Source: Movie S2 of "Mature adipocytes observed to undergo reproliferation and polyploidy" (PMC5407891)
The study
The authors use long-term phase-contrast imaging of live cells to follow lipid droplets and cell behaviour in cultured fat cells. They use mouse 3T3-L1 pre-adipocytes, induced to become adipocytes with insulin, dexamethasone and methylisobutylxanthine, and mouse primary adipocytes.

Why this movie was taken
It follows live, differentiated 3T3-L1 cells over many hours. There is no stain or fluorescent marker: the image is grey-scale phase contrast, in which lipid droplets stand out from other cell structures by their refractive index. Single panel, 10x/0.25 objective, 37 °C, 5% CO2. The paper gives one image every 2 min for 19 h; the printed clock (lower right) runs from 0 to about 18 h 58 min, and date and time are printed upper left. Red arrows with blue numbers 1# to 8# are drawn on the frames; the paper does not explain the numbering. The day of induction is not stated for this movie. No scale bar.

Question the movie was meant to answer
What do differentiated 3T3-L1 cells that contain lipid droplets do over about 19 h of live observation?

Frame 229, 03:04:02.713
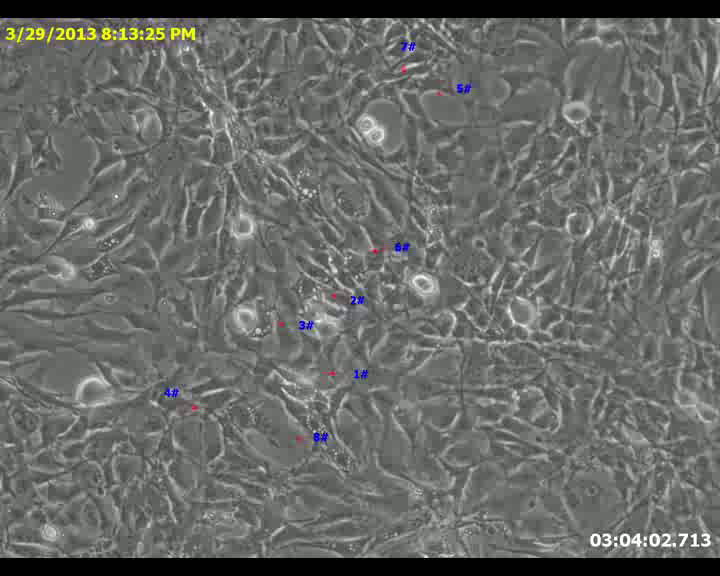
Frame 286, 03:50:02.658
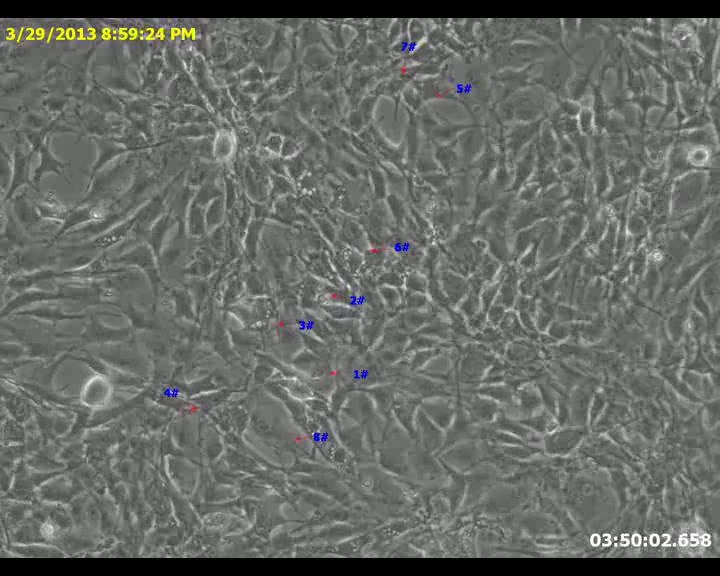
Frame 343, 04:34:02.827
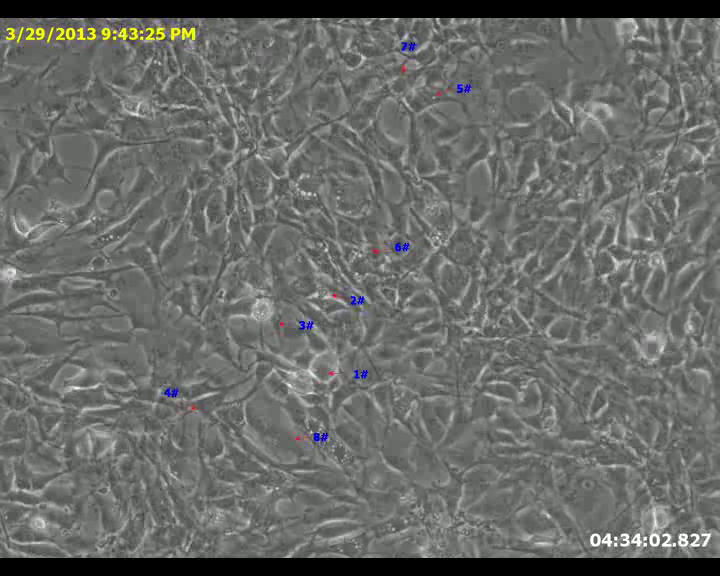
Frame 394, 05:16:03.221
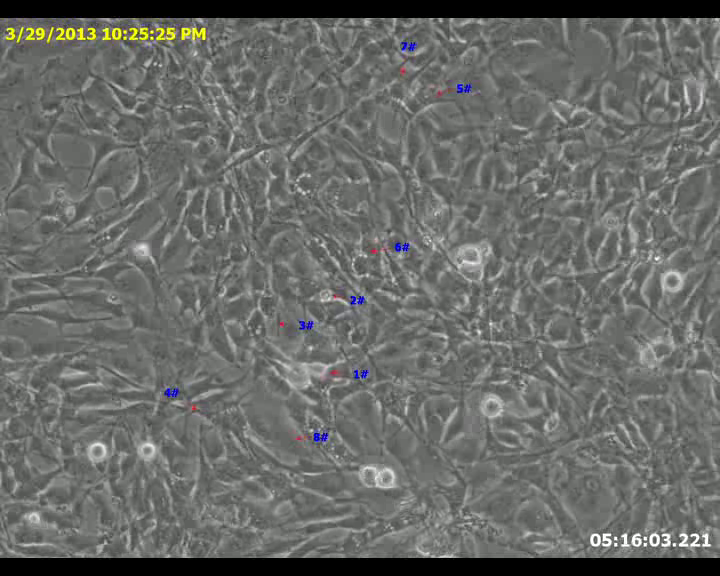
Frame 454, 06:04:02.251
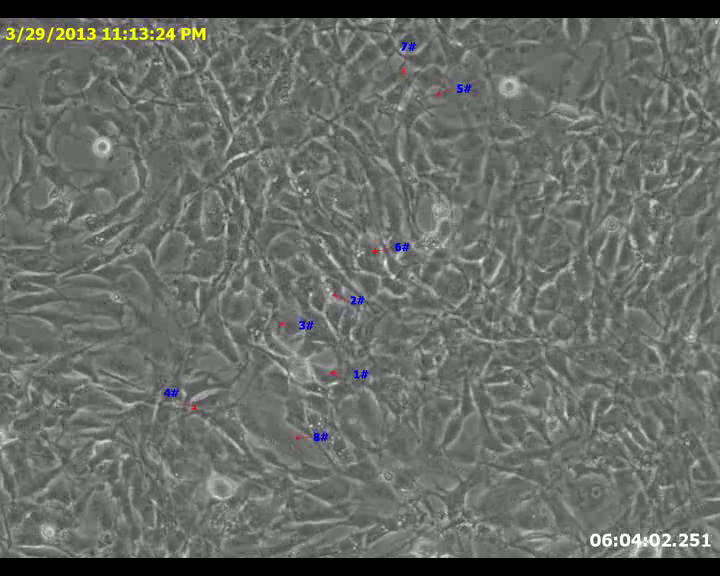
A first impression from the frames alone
A cell with an established multilocular lipid store rounds, cleaves and gives two droplet-bearing daughters. Seen: the cell is flat and carries one large and several small droplets from the start. It becomes a sphere with a mottled interior at about 250-254 min (sampled at 04:20 and 04:34), is two bodies by about 276-278 min, and leaves two spread daughters with droplets by about 290-300 min. Established: adipocytes with visible fat are generally regarded as post-mitotic. Inference: visible lipid does not mark cell-cycle exit in this line, at least at this droplet load. The cells by 1# and left of 6# support this; left of 2# and below 1# are probable cases. Commitment is not measured, so this may be division before terminal commitment rather than re-entry by a mature adipocyte.

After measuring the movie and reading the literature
Fat-storing cell divides and both daughters keep droplets
In this culture, two clearly tracked fat-lineage cells (and probably a third) out of eight arrowed sites split in two while holding visible fat droplets; this is real, but it is the result the source paper was published to report.

Adipocytes are usually taught as cells that stop dividing before they fill with fat. The first reader saw a droplet-bearing 3T3-L1 cell divide and asked whether visible fat marks the end of cycling. The test that would decide how mature the cell was, a commitment marker or even the induction day, does not exist for this movie, so that part stays open.

The event itself is real. The cell left of 3# carries one large droplet and a ring of small ones from the first frame. A round neighbour sits beside it for a while, which makes overlap a fair objection, but that neighbour is gone before division. The cell rounds between frames 313 and 316, about 253 min, droplets come into view inside the sphere, and a furrow forms between 343 and 346, about 275 min. Both daughters respread with droplets. Drift is under half a pixel and no frames are frozen. 

Across the eight arrowed sites I count two clear cases (1#, 3#), one probable (2#) and one possible (5#). Droplets are clear in both daughters only in 3#. Other sites went the other way: two droplet-ringed cells by 8# stayed flat wherever sampled, at 7# it was a neighbour without clear droplets that divided, and the 6# cell was already round at the start with no clear droplets in its daughters. Some droplet-bearing cells divide, then; how common it is cannot be said.

The two clear cells hold few, small droplets beside the paper's own day-8 and stained cells. In another adipogenic line, permanent exit follows a PPARG threshold reached in G1, with PPARG already rising before it. Cells storing some lipid before that point would look like these. I favour that, at about 70%, by inference; the heavier 2# cell counts against it. The first reader gave the same caveat, and 'visible lipid does not mark exit' holds only at this load and in these cells.

The source paper already reports the event: title, abstract, results and this movie's legend. A later study cites it, accepts that droplet-bearing cells divide, and says the video cannot settle the mechanism. The other two movies cannot test it.

Left over are a timing, about 23 min from rounding to furrow, and a hint that the largest droplet goes to one daughter, which chance would also give and which spot counts were too noisy to measure. Interest is low.

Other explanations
1. Re-entry of a terminally differentiated adipocyte (the paper's claim). For: droplets held over 4 h before mitosis, a heavily loaded 2# cell, Ki67 reported in lipid-bearing 3T3-L1 cells. Against: low load in the two clear cells, no marker, no stage. About 25%.
2. A lipid-poor neighbour rounded over the droplets. For: a round cell did sit beside 3# at frames 157-265, and lipid-poor neighbours do divide (7#). Against: the flat cell vanishes as the sphere forms, droplets show inside it, and daughters bear them. About 3%.
3. Granules are vacuoles or lysosomes. For: no stain here. Against: bright, round and refractile, and the paper matches such droplets to ORO and BODIPY in other dishes. About 5%.
4. Apoptosis or blebbing. Against: clean furrow; daughters respread and persist. Under 2%.
5. Compression or focus artefact. Against: stable registration and a stepwise local change. Under 1%; it does limit droplet counts.

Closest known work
PMC5407891 (opened, full text): same movie, same claim; differs in calling the cells mature. Nothing of substance is left as new beyond timing and a per-arrow count.
PMC8836706 (opened, passages): cites this paper, says 'cells with lipid droplets do retain the capacity to divide', says the low video resolution leaves the mechanism open, and finds Ki67 in lipid-bearing 3T3-L1 cells, increased by an MCT1 inhibitor; cytokinesis not monitored.
PMC8198760 (opened, passages): OP9 live imaging; commitment and permanent exit together in G1 at a PPARG threshold; with p21 depleted, cells past the threshold can still divide. Gives the caveat; the passages read do not follow droplets through mitosis.
PMC5112994 (opened, passages): Ki67-positive mature brown adipocytes in mice; another cell type, no live division.
PMC12838972 (opened, passages): review of dedifferentiation; describes division into one lipid-filled and one lipid-free cell, whereas both 3# daughters have droplets.
PMC12095275 (abstract only): cell cycle in human adipocyte dedifferentiation.

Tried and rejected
Overlying lipid-poor neighbour (rejected). Drift or frozen frames (rejected). 6# as a supporting case (rejected). 4#, 7#, 8# as further cases (no division of a droplet-bearing cell in sampled frames). Droplet partition ratio by LoG spots (too noisy). Rounded-body count, 18-25 early and 5-14 later (uncalibrated, confounded by falling contrast; not used). Count of all droplet-bearing cells at frame 1 (detector not specific). Searches for droplet partitioning in adipocyte mitosis returned mainly the source paper.

